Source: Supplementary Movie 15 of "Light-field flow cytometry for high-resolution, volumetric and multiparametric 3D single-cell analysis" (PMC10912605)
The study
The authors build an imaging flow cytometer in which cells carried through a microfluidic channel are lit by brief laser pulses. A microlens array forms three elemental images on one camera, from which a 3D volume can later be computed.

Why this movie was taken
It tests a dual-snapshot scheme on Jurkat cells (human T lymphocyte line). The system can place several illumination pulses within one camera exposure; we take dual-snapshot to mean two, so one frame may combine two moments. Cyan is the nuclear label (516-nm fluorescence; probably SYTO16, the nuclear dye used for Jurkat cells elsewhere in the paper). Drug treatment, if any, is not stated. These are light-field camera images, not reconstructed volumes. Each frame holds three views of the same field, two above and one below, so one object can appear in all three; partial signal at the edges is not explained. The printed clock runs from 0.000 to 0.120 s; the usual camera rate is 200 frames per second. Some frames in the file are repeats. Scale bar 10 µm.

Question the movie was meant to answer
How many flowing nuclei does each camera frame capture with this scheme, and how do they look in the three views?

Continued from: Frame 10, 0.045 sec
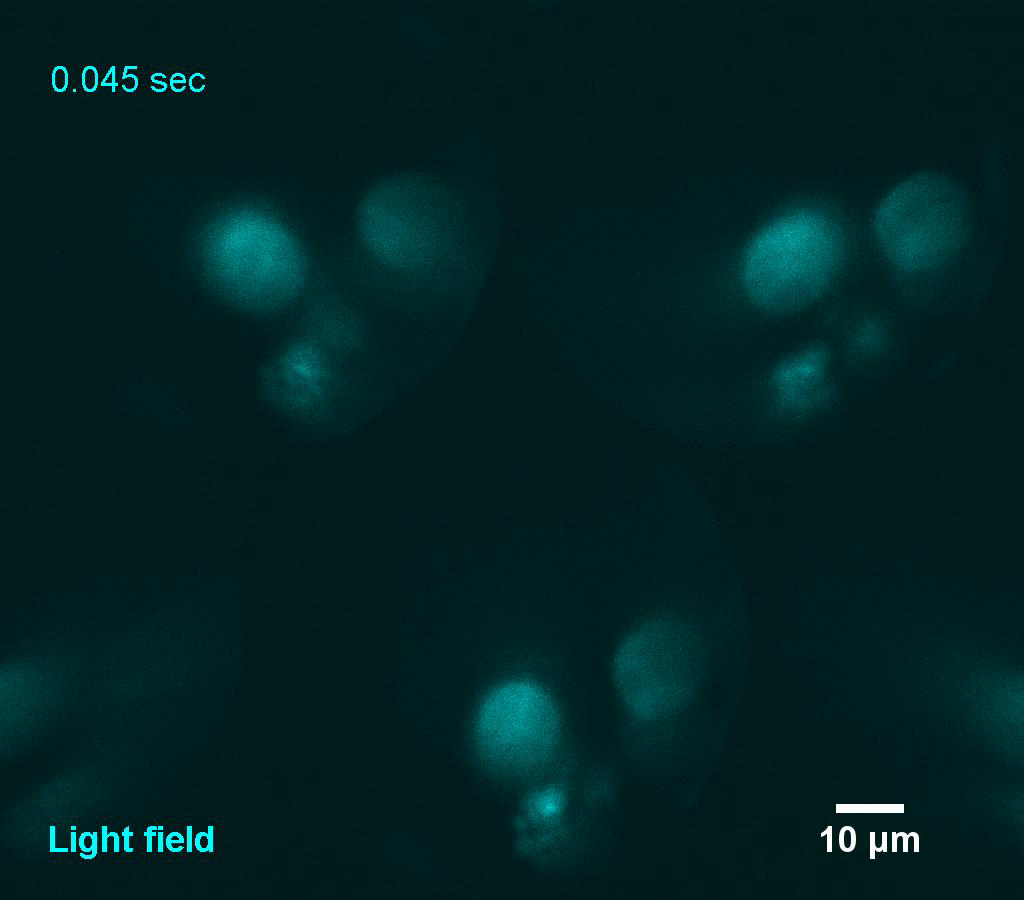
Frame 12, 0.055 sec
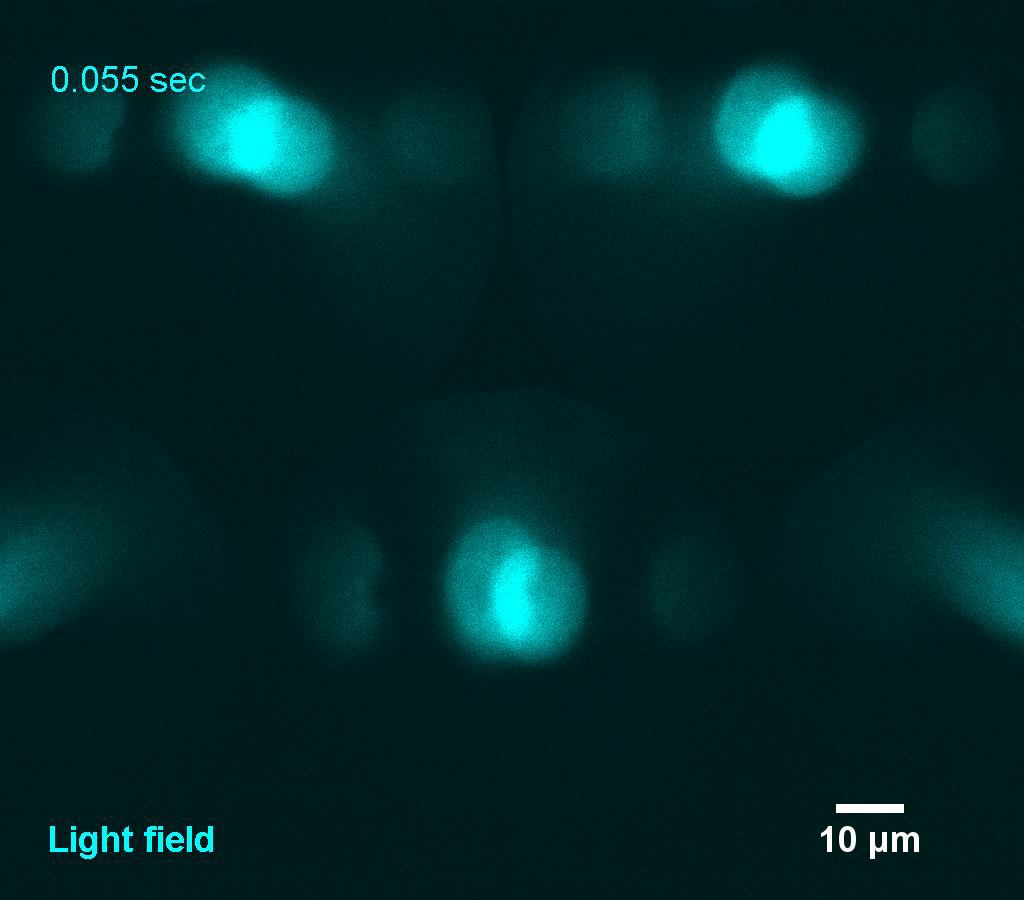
Flow first cleared the fragment-like body and both intact nuclei, leaving one smooth, dim nucleus at 0.050 s, then brought in what are probably two Jurkat cells, each caught twice. At 0.055 s, two bright nuclei overlap at the field centre, with a faint nucleus on either side. In all three views, each faint nucleus lies about 22 µm from the nearest plausible bright partner, at a similar apparent depth.

The strongest evidence is shape: in the lower view, the left faint nucleus has an indented edge, and the bright overlap suggests the same indentation about 23 µm away. Indented nuclei are common in T cells, so this may be one cell's nucleus at two pulses. On this reading, the cells are about 29 µm apart and never touch: one cell's later position falls on the other's earlier position. The overlap is about as bright as the two nuclei added together, so it is summed exposure, not condensed chromatin or division.

The frame captures four nuclear images, from two cells. Neighbouring cells in this scheme can thus look stuck together when they are not.

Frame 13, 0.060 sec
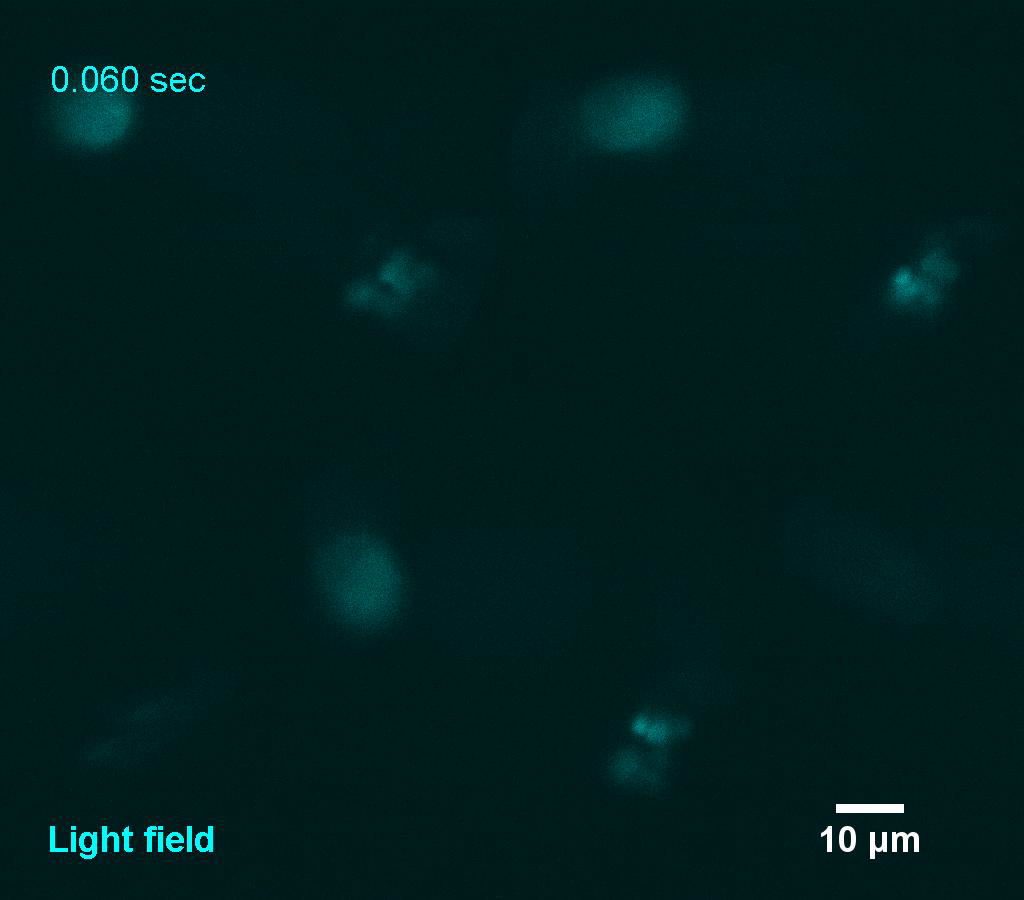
Flow has cleared the overlapping cells within 5 ms and brought in two well-separated cells: one with an intact nucleus, the other with a nucleus that looks broken up. The intact one is smooth and about 13–15 µm across.

The second body, about 49 µm away and 24 µm off the first cell's path, consists of at least three unequal, rounded lumps with dark gaps in all three views. The lumps shift relative to each other between views, so they sit at different depths. In the lower view the main gap separates lumps stacked across the usual pair axis, so double exposure along that axis does not explain it. Apoptotic nuclear fragmentation is the likeliest reading, as at 0.045 s; a multilobed or abnormally dividing nucleus is possible.

Neither body shows a clear second exposure. The cells lie on opposite sides of the field and the space inward of each is dark, so their other positions probably fall beyond the field edges, which a usual 20–28 µm step would do. The smooth nucleus outshines the one near the same place at 0.055 s by about 1.4-fold, as expected from lying 3 µm nearer the centre. The frame captures one intact nucleus and one fragmented body.

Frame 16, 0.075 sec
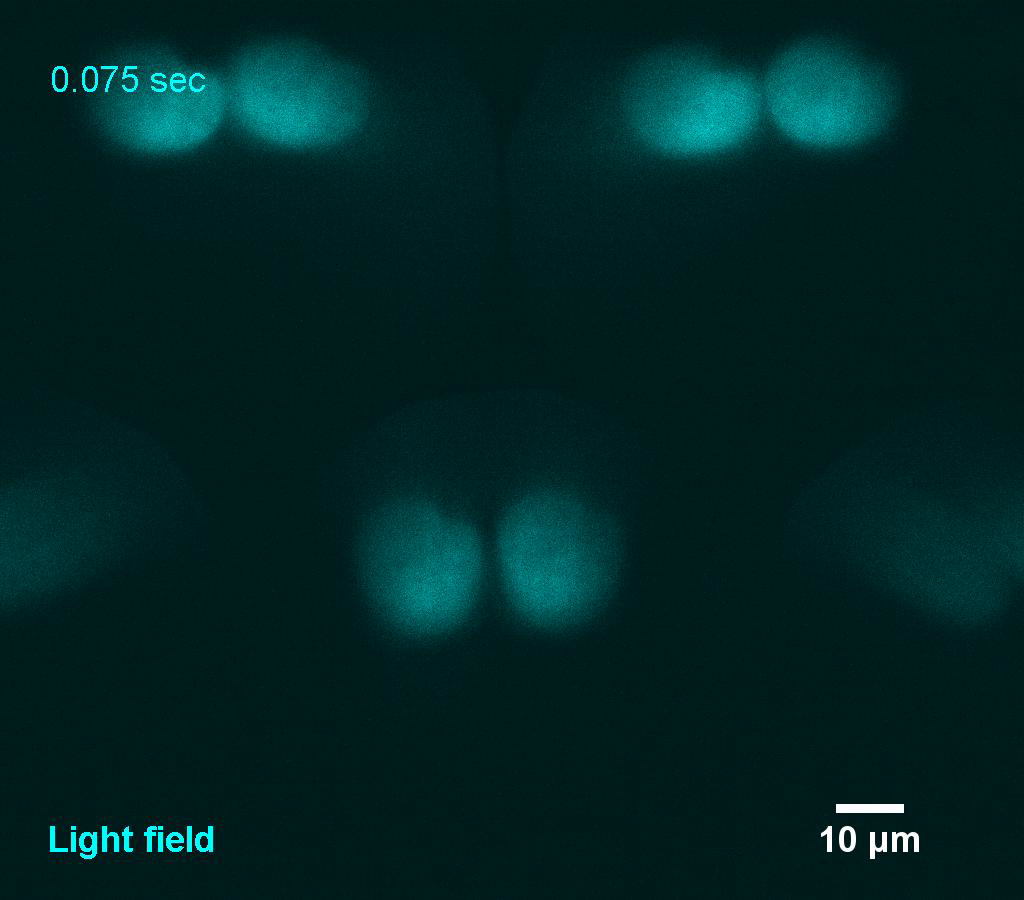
Flow has brought through a dim nucleus at 0.065 s, then a bright, mottled one 14–16 µm across at 0.070 s, each with a very faint possible second exposure 21–23 µm away. By 0.075 s it has replaced them with two unusually large Jurkat nuclear images, about 17–20 µm across and longer in the lower view.

Their offsets between views nearly match those of the 0.070 s nucleus, so they lie at similar depth and defocus alone is unlikely to explain their size. Late-cycle or polyploid DNA content could, whereas newly divided daughters should be smaller.

Both images lie at one depth, 20–21 µm apart in every view, as expected for one cell caught twice. The notch in one image recurs on the same side of the other, fainter but in place, and their internal patterns match far more closely than those of unrelated nuclei. A shared notch and texture make one large, indented nucleus at two pulses the likelier reading, so the gap between the images is distance travelled rather than two abutting cells. Neither shows fragmentation or separated chromosomes. The frame captures two nuclear images, probably from one cell.

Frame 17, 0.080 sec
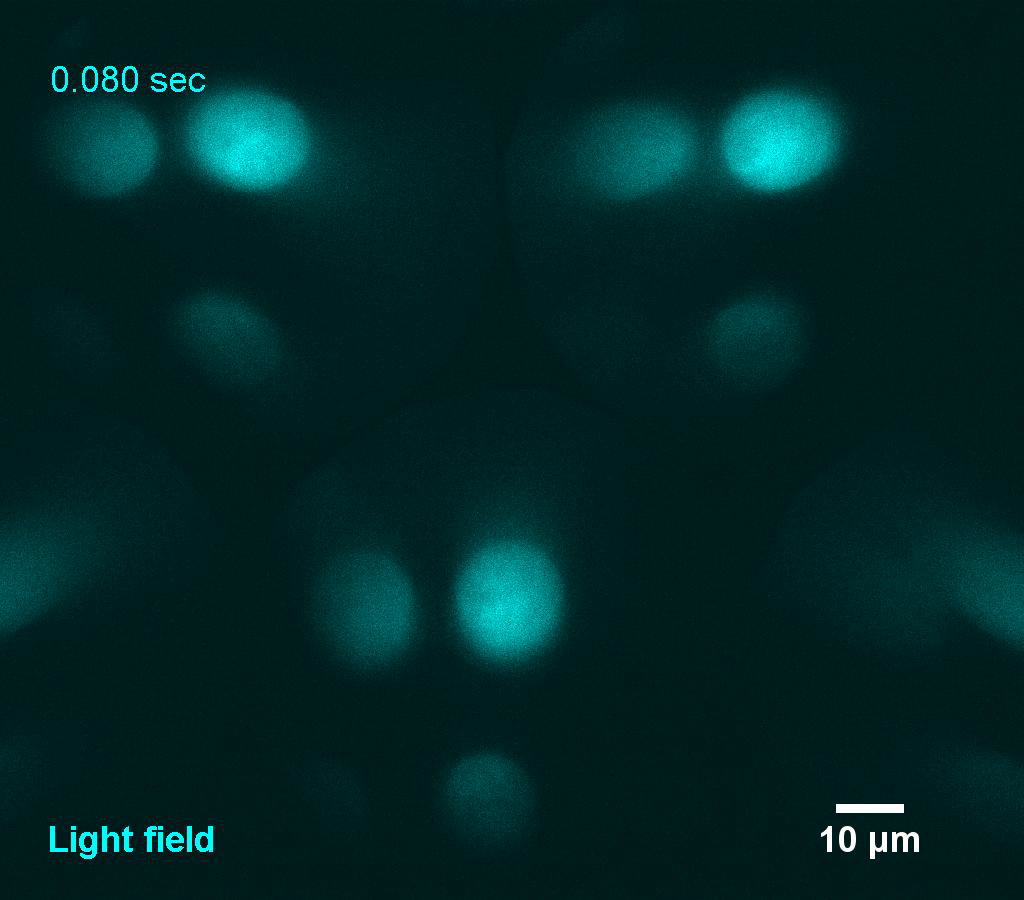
Flow has replaced the two large nuclear images within 5 ms, probably bringing in two Jurkat cells, each caught twice. One appears as a bright, smooth nucleus, about 15–18 µm across, with a dimmer partner 21 µm away in every view and so at matching depth. About 29 µm to the side, a smaller nucleus, about 13–14 µm, has a barely visible partner some 22–23 µm along the same axis. Nearly equal spacing fits two cells carried at similar speed between pulses, but the faintest image is too dim to identify, so three or four cells remain possible.

In both pairs the dimmer image lies farther out. The 0.075 s pair straddled the field's midline and matched in brightness, so illumination probably peaks there. The brightness gaps therefore say little about DNA content, although dye uptake may differ between the cells.

Neither clear nucleus shows mitotic chromosomes or fragmentation. The frame captures four nuclear images, most likely from two cells.

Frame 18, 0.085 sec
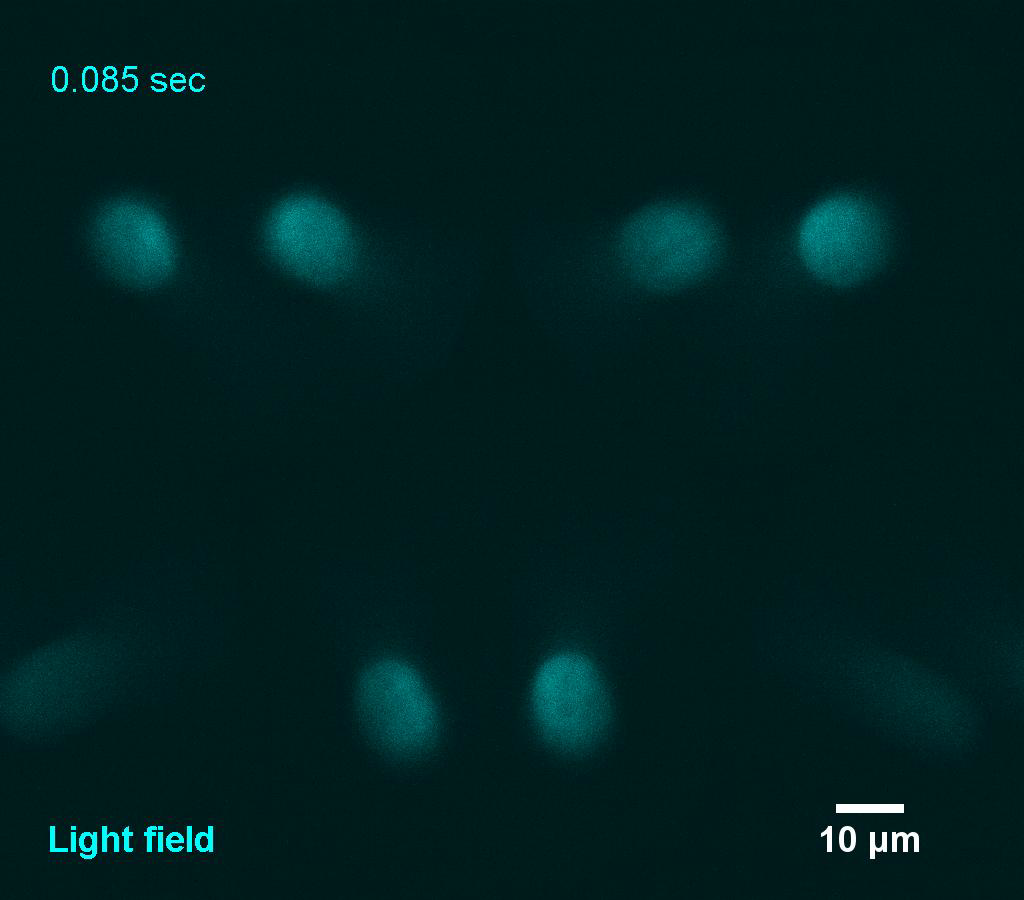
Flow has cleared the previous cells within 5 ms, leaving what is probably one ordinary Jurkat cell caught by both pulses. Two smooth nuclei of similar size, about 12–14 µm across and taller in the lower view, lie 25 µm apart in every view with nearly identical offsets, so they share a depth. No third nucleus complicates the pairing, making this one of the cleanest candidates for a double exposure.

The cell's path runs between the two paths seen at 0.080 s, at similar depth, yet its spacing is wider than their 21–23 µm. If the pulse interval is fixed, this cell moved roughly 10–20% faster. Its place across the channel might contribute, but so might small depth differences or cell size, and nothing here separates them.

The inner image is slightly brighter, consistent with central illumination. In the lower view both outlines lean the same way, and their internal patterns match better than those of unrelated nuclei, which favours one cell that hardly rotated between pulses. Two similar cells remain possible. Neither nucleus shows mitotic chromosomes or fragmentation. The frame captures two nuclear images, most likely from one cell.

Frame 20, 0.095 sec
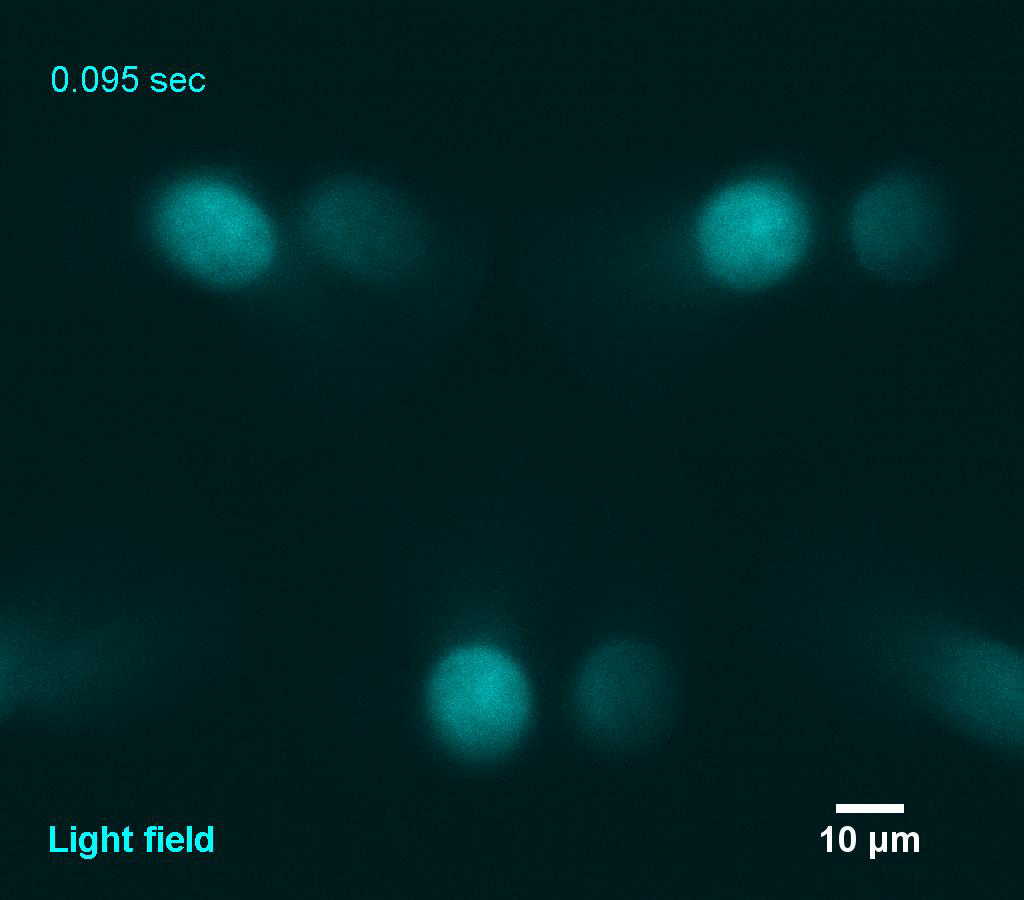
Flow first left one dim nucleus at 0.090 s, then by 0.095 s brought in a larger Jurkat cell, probably caught by both pulses. Two smooth nuclear images, about 14–17 µm across and similar in size and outline, lie 22 µm apart in every view with matching offsets, so they share a depth. The partner is about threefold dimmer and farther from the field centre, so uneven illumination can explain the gap without a DNA difference. Two cells remain possible.

This nucleus is wider than the 12–14 µm one at 0.085 s, although their depths are similar, so defocus does not explain its size. A late-interphase cell with replicated DNA would fit; neither image shows condensed chromosomes or fragments.

The two cells' paths differ by only 1–2 µm, yet their spacing falls from 25 to 22 µm, so place across the channel does not by itself set how far a cell moves between pulses. The larger cell moved less; a lag of larger cells, a small difference in depth or fluctuating flow are possible causes. The frame captures two nuclear images, most likely from one cell.

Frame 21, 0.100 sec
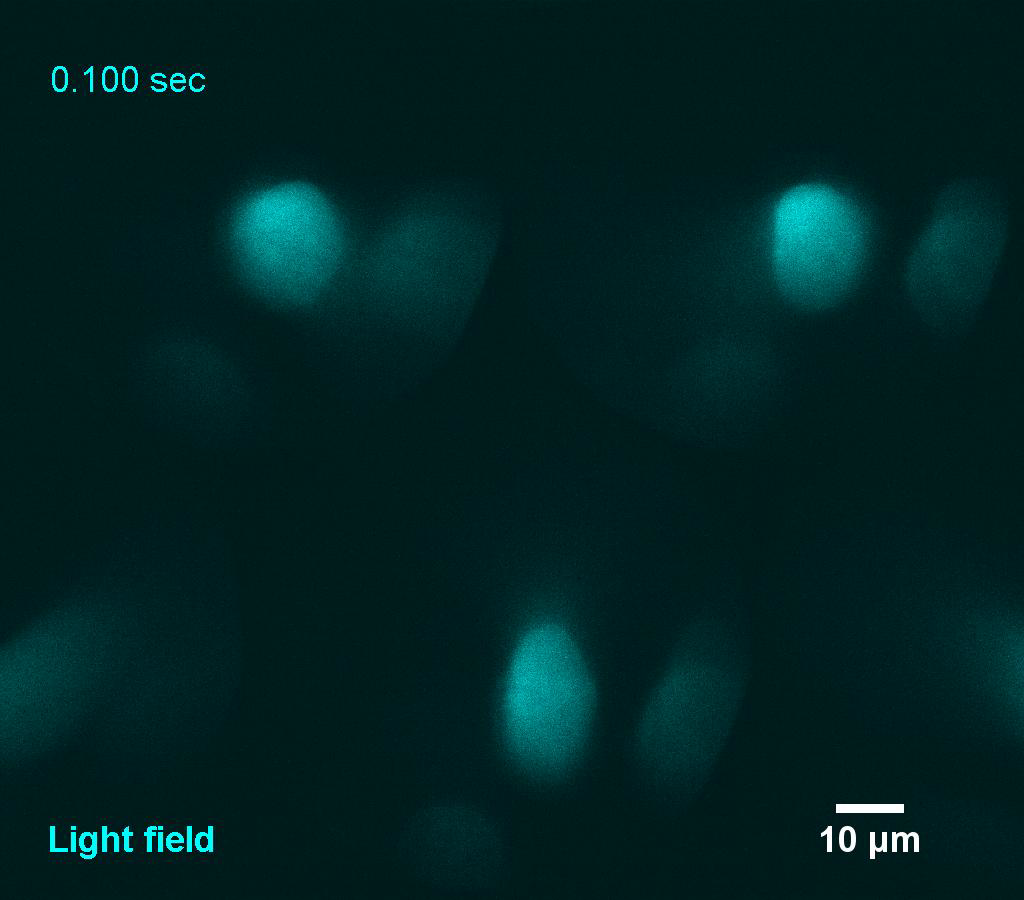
Flow has replaced the single large cell within 5 ms, bringing in a bright nucleus and a several-fold dimmer companion 20–21 µm away in every view, with another cell far off to the side. Similar offsets place the pair at nearly matching depth, as one cell caught twice would show, but the rest of the evidence is weaker than for earlier pairs.

The companion lies about 3 µm to the opposite side of the flow axis from other pairs, is about twice as bright as its place in the field predicts, and slants differently from the bright nucleus. It is also cut by the field edge, which distorts its outline. Two neighbouring cells are therefore at least as likely as one cell caught twice; a single elongated nucleus tumbling between pulses would explain the slant but not the extra brightness.

Both nuclei look stretched, the bright one about 14 by 24 µm in the lower view but only 14–17 by 18–19 µm in the upper ones, so viewing angle or defocus contributes.

A third, very faint nucleus lies about 25 µm from the bright one, off its path. It is dim despite lying near the middle of the pair axis, so weak dye uptake or light falling off across the channel is likely. No nucleus shows clear fragmentation or mitotic chromosomes. The frame captures three nuclear images, from two or three cells.

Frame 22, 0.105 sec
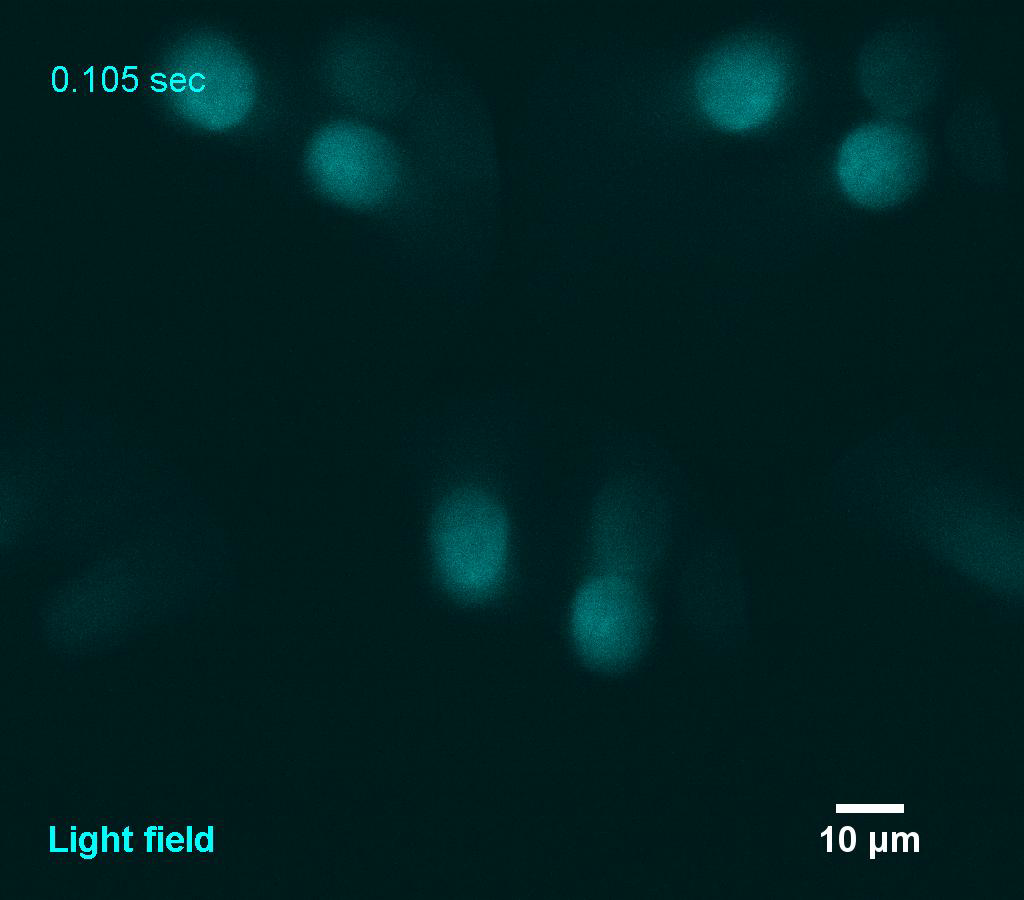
Flow has replaced the last cells within 5 ms, probably bringing in two ordinary Jurkat cells side by side. Their smooth nuclei, 13–14 µm across in the upper views, lie about 23 µm apart and at similar depth. They sit obliquely to the usual pair axis, on paths roughly 10–11 µm apart, so they are not one cell caught twice. Neither shows mitotic chromosomes or fragmentation.

One nucleus has a several-fold dimmer partner 23 µm along the usual axis in every view, fitting a second exposure. If so, its apparent contact with the second cell is not adhesion. A barely visible sliver beyond the second cell, cut off by the field edge, fits that cell's own second exposure.

Both partners are about as dim as their distance from the field centre predicts, so neither unequal pulses nor a change in the cells is needed. The second cell matches the first in brightness although it lies farther out in weaker light, so its nucleus is probably about twice as strongly labelled, through more DNA, more dye uptake or better light on its path. This frame captures four nuclear images, probably from two cells.

